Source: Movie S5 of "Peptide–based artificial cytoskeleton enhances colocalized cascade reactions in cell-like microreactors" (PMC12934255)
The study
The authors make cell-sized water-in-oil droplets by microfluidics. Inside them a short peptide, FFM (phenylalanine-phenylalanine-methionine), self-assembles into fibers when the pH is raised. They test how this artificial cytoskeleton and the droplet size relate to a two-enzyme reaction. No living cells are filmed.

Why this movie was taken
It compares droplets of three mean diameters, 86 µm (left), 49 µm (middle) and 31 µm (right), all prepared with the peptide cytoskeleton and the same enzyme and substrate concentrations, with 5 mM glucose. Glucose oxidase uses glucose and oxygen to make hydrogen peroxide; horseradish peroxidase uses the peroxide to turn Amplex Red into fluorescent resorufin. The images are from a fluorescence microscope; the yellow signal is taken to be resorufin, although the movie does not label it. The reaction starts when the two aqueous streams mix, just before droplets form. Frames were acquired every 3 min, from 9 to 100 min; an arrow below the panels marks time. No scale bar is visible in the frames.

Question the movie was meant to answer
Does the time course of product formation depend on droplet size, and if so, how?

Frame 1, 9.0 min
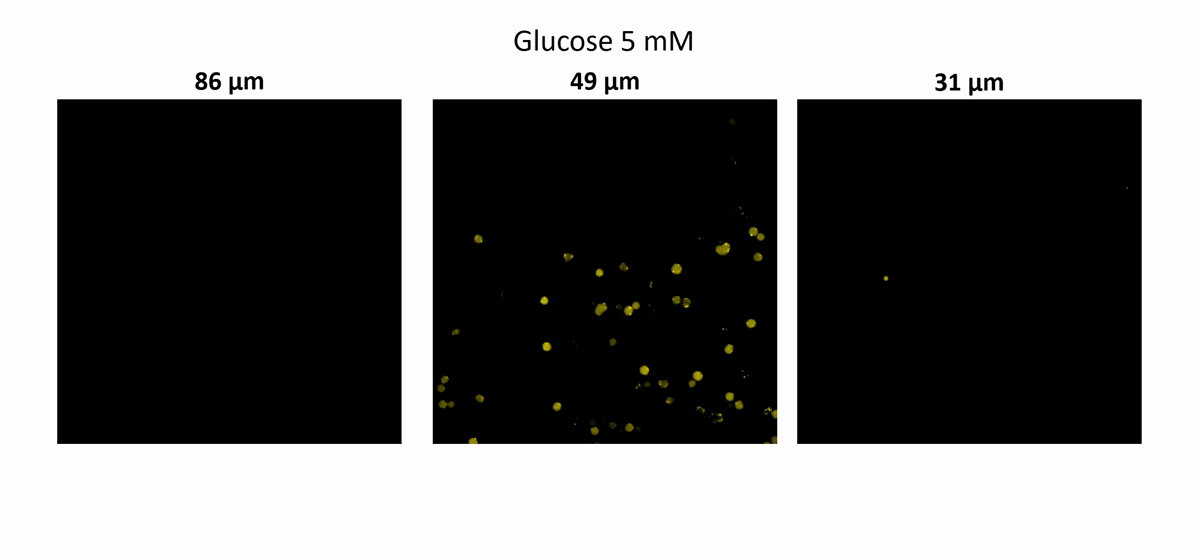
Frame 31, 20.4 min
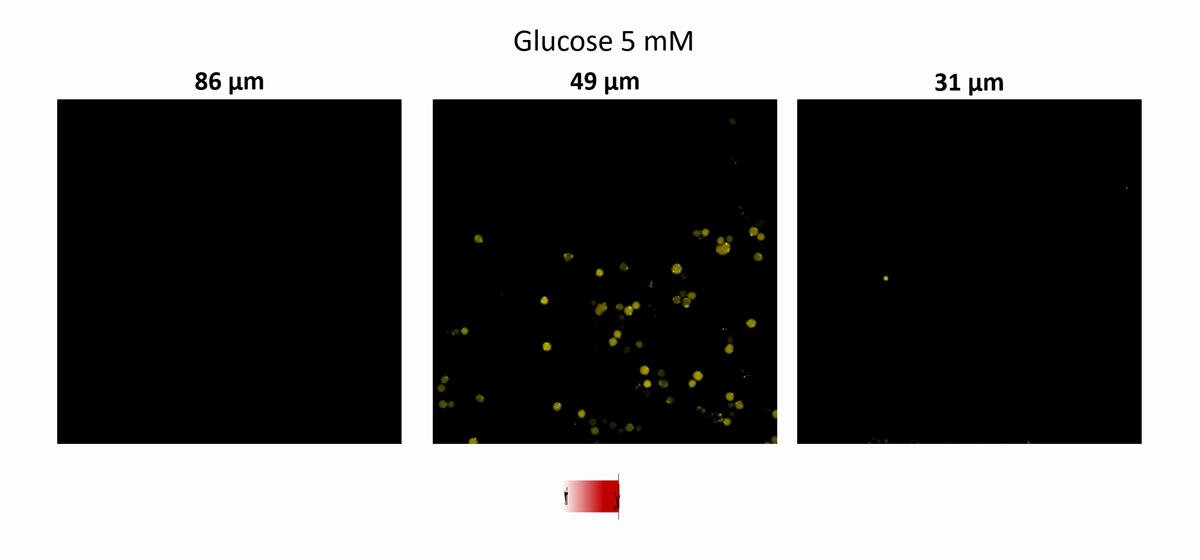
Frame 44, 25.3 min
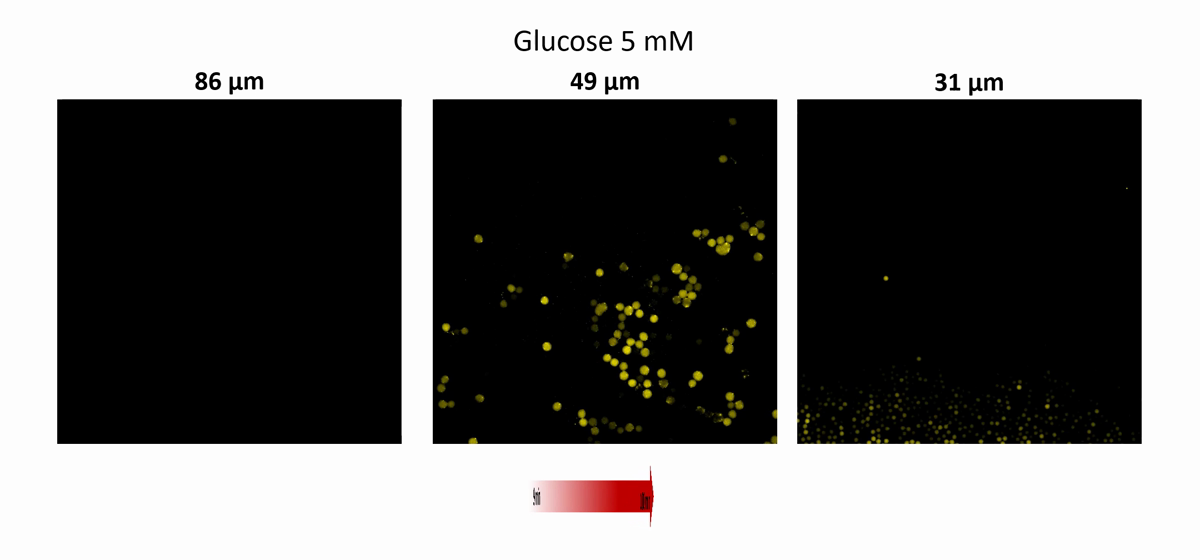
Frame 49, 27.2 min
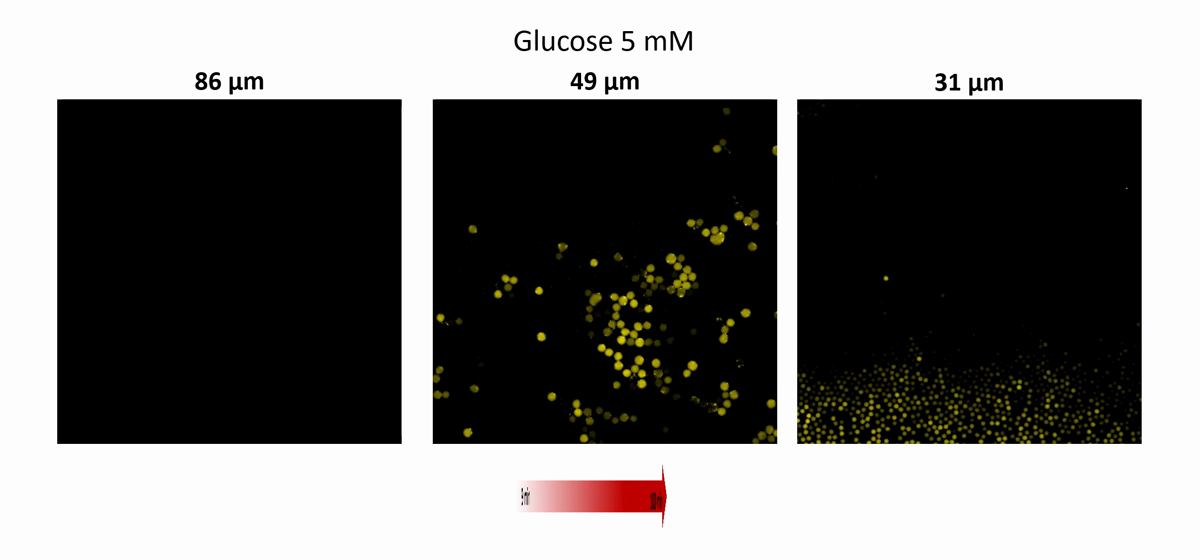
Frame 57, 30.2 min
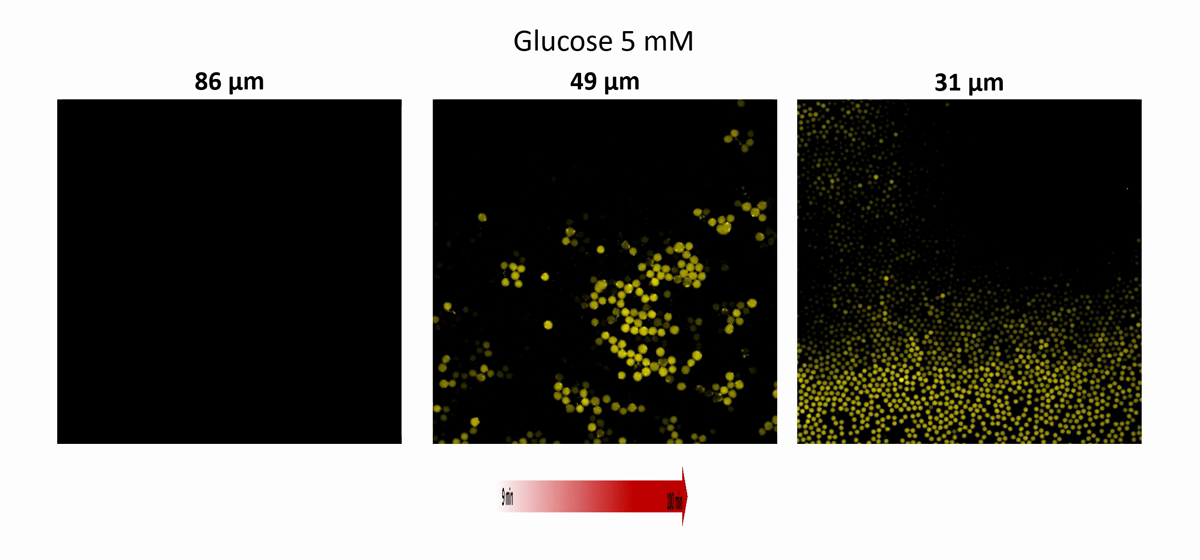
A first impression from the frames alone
Long dark phase before a fast rise: droplets may have to use up something before resorufin can build up. Frames: individual droplets stay undetectable for tens of minutes, then brighten in place over a few acquisitions, whether they start early or late. Knowledge: resorufin needs one peroxide per molecule or thereabouts, and air-saturated water already holds about 0.25 mM oxygen, so if Amplex Red is in its usual tens-to-hundreds of micromolar range, the oxygen enclosed at droplet formation could support much of the signal without any lag. Oxygen entry alone would then give a gradual early rise rather than a dark phase. Inference: a peroxide sink or reductant may be consumed first. The methionine thioether of FFM can be oxidised by peroxide, although usually slowly, so impurities, catalase in the glucose oxidase preparation or peroxide escape into oil are equally possible. Low gain and a detection threshold could also produce an apparent lag.

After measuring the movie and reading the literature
Droplets light late and fast; blackness partly display
In the smallest droplets the glow really does come on late and fast, in an order set largely by where the droplet sits in one field, but the black phase of the largest droplets is a display effect, and the peptide using up the peroxide is an unlikely cause because the same peptide causes no delay in bulk solution.

Glucose oxidase makes peroxide; peroxidase uses it to form fluorescent resorufin. The first reader saw a long dark phase, then a fast rise, and suspected a peroxide sink, perhaps the peptide's methionine.

Limits first. No unclipped images are available, so darkness in the two smaller sizes cannot be tested, and oxygen, pH and droplet age were not measured. The 86 µm slopes do not rule out a linear rise under a threshold (0.88, CI 0.80-1.27, predicted 0.79). The spatial order found below was weak in Movies S3 and S4 (R2 0.15 and 0.08).

What is seen: in the 31 µm field, 2666 of 2696 droplets could be followed, and 2644 of those rise too late and too steeply to be a line from time zero unless the display hides more than their whole visible plateau. Late droplets rise as fast as early ones (1.10, CI 1.09-1.11), where a straight line predicts 0.80. The 49 µm field agrees, but 232 of 758 tracks were lost. Fibre droplets in S3 and S4 also rise late; no-fibre droplets do not jump.

The blackness is not wholly real. Early 86 µm pixels are exactly zero, yet Fig. 6A shows the same droplets glowing at 9 and 45 min, and Fig. 6D plots about 0.27 at 9 min. S4 likewise hides glow shown in Fig. S18. The movies are clipped.

The peptide sink is unlikely. In bulk with FFM nearly all Amplex Red is converted within a minute, faster than without (Fig. S19A), although at 200 mM glucose. Other sinks remain untested. The reader's stoichiometry holds: Amplex Red is about 0.067 mM, below the roughly 0.25 mM oxygen of air-saturated water (established knowledge).

In 31 µm, position explains 84% of onset variance, equally so for half-rise time, while final brightness explains 11%. In 49 µm it explains 45%. In 86 µm brightness explains onset as well as position does, so no spatial claim is made there. A field-scale cause such as oxygen entry, pH recovery or droplet age is inference. Resorufin is known to bleach reversibly without oxygen (PMC6007170), but earlier plateaus at higher glucose speak against oxygen alone, and neighbours share residual onset, so a smooth field is not everything.

The averaged sigmoids are already in Figs 5 and 6. What is left is single-droplet steepness, one onset map and a warning about clipped movies. Modest interest.

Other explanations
1. FFM thioether consumes peroxide first: about 4%. Against: in bulk, 4.15 mg/mL FFM with 0.058 mM Amplex Red and 200 mM glucose gives about 0.052 mM resorufin at 0.5 min, faster than without FFM (Fig. S19A). For: the late jump is seen only in fibre droplets. Not tested in bulk at 5 mM glucose.
2. Another sink (catalase, impurity, loss to oil): about 12%, untested. Catalase abolishes the GOx-HRP signal but is not used up.
3. Display threshold on a linear rise: about 3% in 31 µm (slope test); not excluded in 86 µm by slope, though Fig. 6D itself is flat then rising there.
4. Resorufin held colourless by reduced GOx while oxygen is low: about 12%, untested. Resorufin is reversibly bleached in anaerobic NADH-fed particles, which also lists a paper titled 'Resorufin as an electron acceptor in glucose oxidase-catalyzed oxidation of glucose' (not opened). Against: faster at higher glucose; only a slow decline in bulk.
5. pH drift after the pH 12 stream: about 20%, inference; final pH depends steeply on mixing (Tables S3, S4).
6. Droplet age or filling order: about 15%, inference; droplets were collected in a tip and injected into a trap chip.
7. Uneven illumination plus threshold mimicking a front: small in 31 µm (final brightness alone R2 0.11), serious in 86 µm (0.69).

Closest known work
Nearest: PMC12934255 (source, opened) - same averaged delayed rise. Left as new: the per-droplet steepness (31 µm, 2644 of 2666) and the onset map in one field; and that the movie clips real signal. PMC6007170 (opened, passages) - resorufin formation depends on oxygen and resorufin is reversibly bleached in anaerobic conditions; mitochondrial particles, not GOx droplets. PMC7697390 (opened, passages) - ammonia crosstalk and pH change between HFE-7500/PFPE-PEG droplets; not oxygen or GOx. PMC5196434 (opened, passages) - no proximity effect in GOx-HRP, catalase suppresses signal; no droplets. PMC6778136 (not opened, abstract only) - small-molecule transfer between droplets. Seven searches found no lit front of GOx-HRP droplets; that is a limited search.

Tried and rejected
Gain rescue of black pixels: they are true zeros. Linear-from-zero plus floor: rejected in 31 µm, weakly in 49 µm, not in 86 µm. My first statement that position governs onset in all three panels was too wide: in 86 µm final brightness explains onset as well or better (0.69 against 0.61), so it is withdrawn there. The probability of a field-scale cause was lowered after weighing S3 and S4. FFM sink: contradicted by Fig. S19. Held frames: about 6 per acquisition, so only refreshes were used. Saturation: under 1% of pixels at 250 or more. Intensity was not converted to concentration; the calibration saturates (Fig. S19B).

